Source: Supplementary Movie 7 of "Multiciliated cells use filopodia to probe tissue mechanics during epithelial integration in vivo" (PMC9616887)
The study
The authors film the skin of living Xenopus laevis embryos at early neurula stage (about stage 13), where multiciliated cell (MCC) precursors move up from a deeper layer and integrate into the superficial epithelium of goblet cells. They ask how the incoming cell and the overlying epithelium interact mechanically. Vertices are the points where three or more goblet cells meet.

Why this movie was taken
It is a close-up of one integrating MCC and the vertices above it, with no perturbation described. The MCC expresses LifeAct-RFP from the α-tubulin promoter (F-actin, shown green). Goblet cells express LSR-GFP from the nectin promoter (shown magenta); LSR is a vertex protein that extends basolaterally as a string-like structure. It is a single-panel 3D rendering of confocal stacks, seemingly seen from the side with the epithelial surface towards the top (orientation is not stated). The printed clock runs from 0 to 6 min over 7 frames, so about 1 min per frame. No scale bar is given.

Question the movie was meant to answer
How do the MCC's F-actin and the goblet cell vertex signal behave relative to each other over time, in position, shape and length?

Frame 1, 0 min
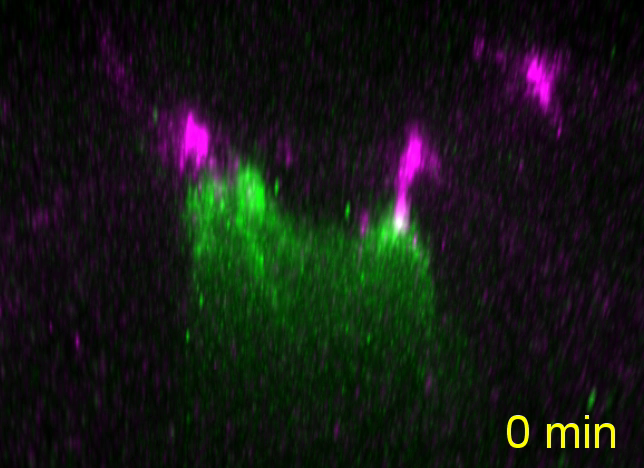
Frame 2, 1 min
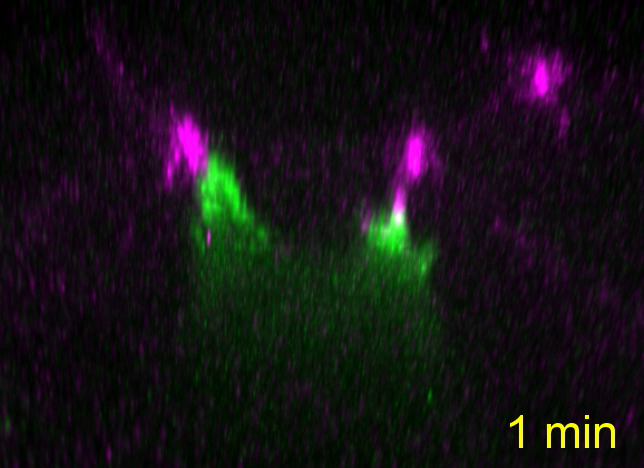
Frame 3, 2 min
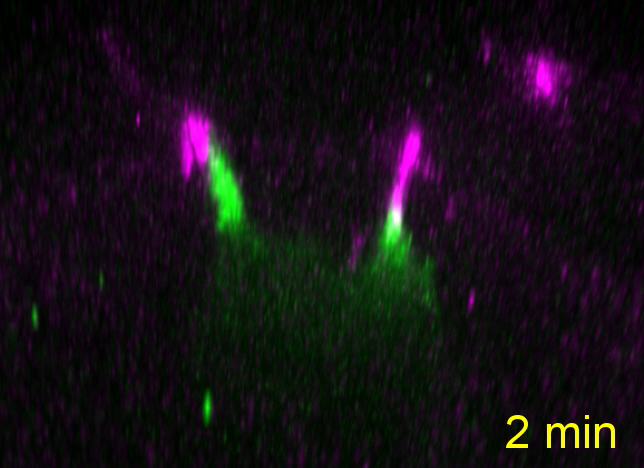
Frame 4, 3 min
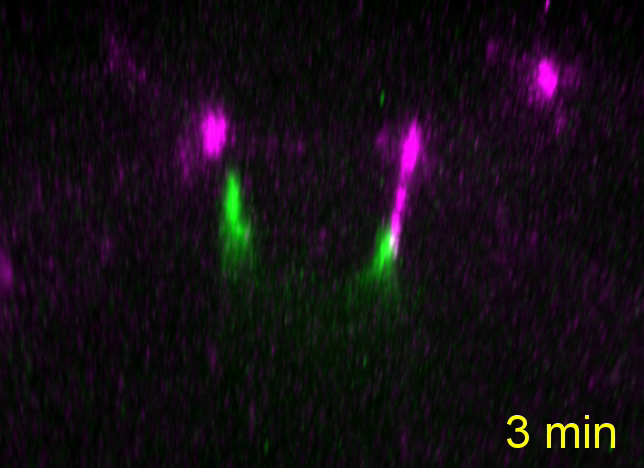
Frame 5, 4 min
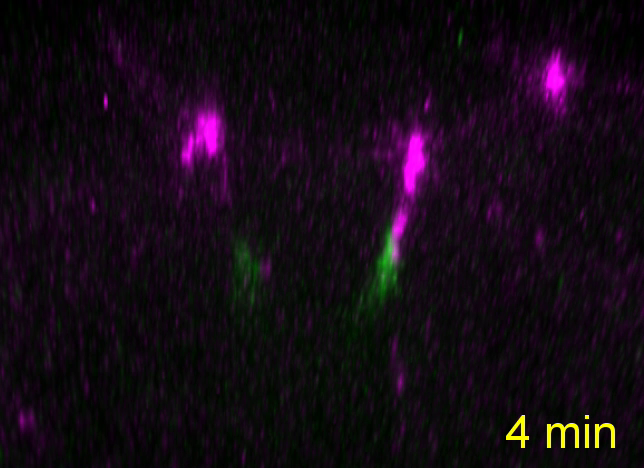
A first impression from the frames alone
The string's tilt follows MCC coupling more sharply than its length, and the tilt reverses after actin leaves. Seen: the lower tip leans toward the MCC while actin overlaps it, and the lean is greatest at about 3-4 min. At 5 min, when the actin has separated, the string is nearly upright. At 6 min the tip lies slightly outward of the top. Length hardly recovers over the same interval. Inference: the MCC exerted a sideways, inward load that was released quickly, while axial elongation relaxed slowly or was plastic. The notes describe the string as more upright, but not the sign reversal or the different recovery of angle and length. Part of the reversal at 6 min comes from the string top moving inward, and rotation in depth could contribute.

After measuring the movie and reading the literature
Vertex string swings as cell contact ends
In one event, a string-like protein structure under a skin-cell corner swung from leaning toward the incoming cell to leaning slightly away as that cell's actin left, but nearby strings with little or no such contact sometimes swing as far, so this one swing cannot show that a sideways pull was released.

An LSR string hangs below a goblet cell vertex; an MCC protrusion meets its lower end, then leaves. The first reader saw the string lean toward the MCC and then away while length hardly recovered, and inferred a quickly released sideways load with slow or plastic elongation.

The decisive tests cannot be run: there are no 3D coordinates, no contact-free string sampled each minute, and no perturbation of the contact in the movies opened. The cause is untested, and the claim rests on one event.

The sign change is seen. Tilt runs -10, -15, -13, -10, -11, -1, +4 degrees from 0 to 6 min, with SD below 1 degree after the first frame; length is about 110 px at 0-2 min, 138 at 3-5 and 128 at 6. Tip actin is gone by 5 min. But the lean peaks at 1 min, not 3-4; the view is oblique, with the local speckle axis at -6 to -8 degrees; the last step is mostly the top moving inward; and the string is beaded and almost broken at 5-6 min.

Strings with little or no MCC contact sometimes swing as far. Against the event's 15.4-degree change in 2 min, 1 of 24 steps in three Movie 13 strings and 3 of 17 in one Movie 3 string reach 15 degrees, one of these poorly traced. So the swing is in roughly the top tenth of controls: not unprecedented, not typical. My first, looser tracing overstated this.

In the only other pulling event, Movie 8, there is no reversal. The lean stays at about 10-15 degrees over frames 9-14 as actin fades, then falls to 1 degree; but it also fell to 1 degree while bound. The bright part of the string shortens before the lean goes, leaving a bead. The paper's mean of nine events likewise shortens soon after its peak. The proposed order, angle first and length later, is thus seen in 1 of 2 events, and the slow-length half is opposed by the average.

The paper reports elongation and retraction, plots length and F-actin, and shows in-plane vertex retraction after contact loss. Supplementary Fig. 2a stops before the reversal. I found no tilt measurement in what I read. What remains new is one string's change of tilt. Ordinary swinging (about 45%) and a released sideways load (about 40%) are close to equal; slow axial relaxation is unlikely. Tracking contacted and uncontacted strings in 3D every few seconds would decide.

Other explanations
1. A sideways inward load released at detachment, about 40%. For: the tip, not the top, moves 14 px outward between 4 and 5 min; the change is in the top tenth of control steps; in Movie 8 the lean also falls, 13.8 to 0.8 deg over frames 13-16 with actin faint. The source paper reports junction vertices drawn together and retracting when MCC contact is lost. Against: in Movie 8 the lean stays at about 10-15 deg over frames 9-14 while actin fades, never reverses, and was already 1.3 deg while bound at frame 6. One event with reversal out of two.
2. Slow or plastic axial relaxation, about 10%. For: length is 128-138 px after release here. Against: Movie 8's main string falls from 207 to 133 px in one 30-s frame (composite, threshold 80), though at lower thresholds it stays long and a bead remains; the paper's mean of 9 events falls from about 6.2 to 4.5 um within about 1 min (read by eye, Supplementary Fig. 2c).
3. Projection or depth tilt as the main cause of the swing, about 15%. For: oblique view, local axis -6 to -8 deg, depth motion unseen. Against: no camera rotation.
4. Tissue drift, low for 4-5 min (top moves 3 px), but top movement dominates 5-6 min.
Readings 2 and 3 can accompany either of the others, so the percentages overlap.

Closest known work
PMC9616887 (source; passages, Figs 2 and 5, Supplementary Figs 2 and 6 opened) is the nearest: same event, contact loss, length and F-actin measured, and in-plane vertex retraction after contact loss. Left as new: only the tilt of one string and its sign change; its length result disagrees with the slow-recovery reading.
PMC12274442 (opened by keyword passages): cites the source for MCC probing and anchoring; no string mechanics in those passages.
PMC12505278 and PMC6037471 (abstract openings only): tricellulin and monolayer mechanics; vertex sliding in Drosophila. Neither opening mentions string tilt.
Searches in checks gave no paper on LSR string tilt; this is a limited search.

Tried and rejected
Automatic components in Movie 13 merged strings with junctions; replaced by seeded tracing, then by an 18-setting sweep with line fits, comparable to the main measurement. The sweep weakened my first control result: in a check, 3 of 32 steps reached 15 deg over four strings, but 2 of those depended on frame 1 and one was on a string with MCC actin near its tip; after excluding that string it is 1 of 24. A check's Movie 3 maximum of +19 deg is unreliable (SD 9.6); without it the range is -15.7 to +11.9. The far-right vertex of the main movie also drifts (13.5 to -1.8 deg) but is too round to count. The ridge trace ran into MCC signal at 0-1 min. Whether Movies 7 and 8 are one event from two views is unsettled; Supplementary Fig. 2b, not 2a, is stated to be Fig. 2e. A check failed on a library attribute.

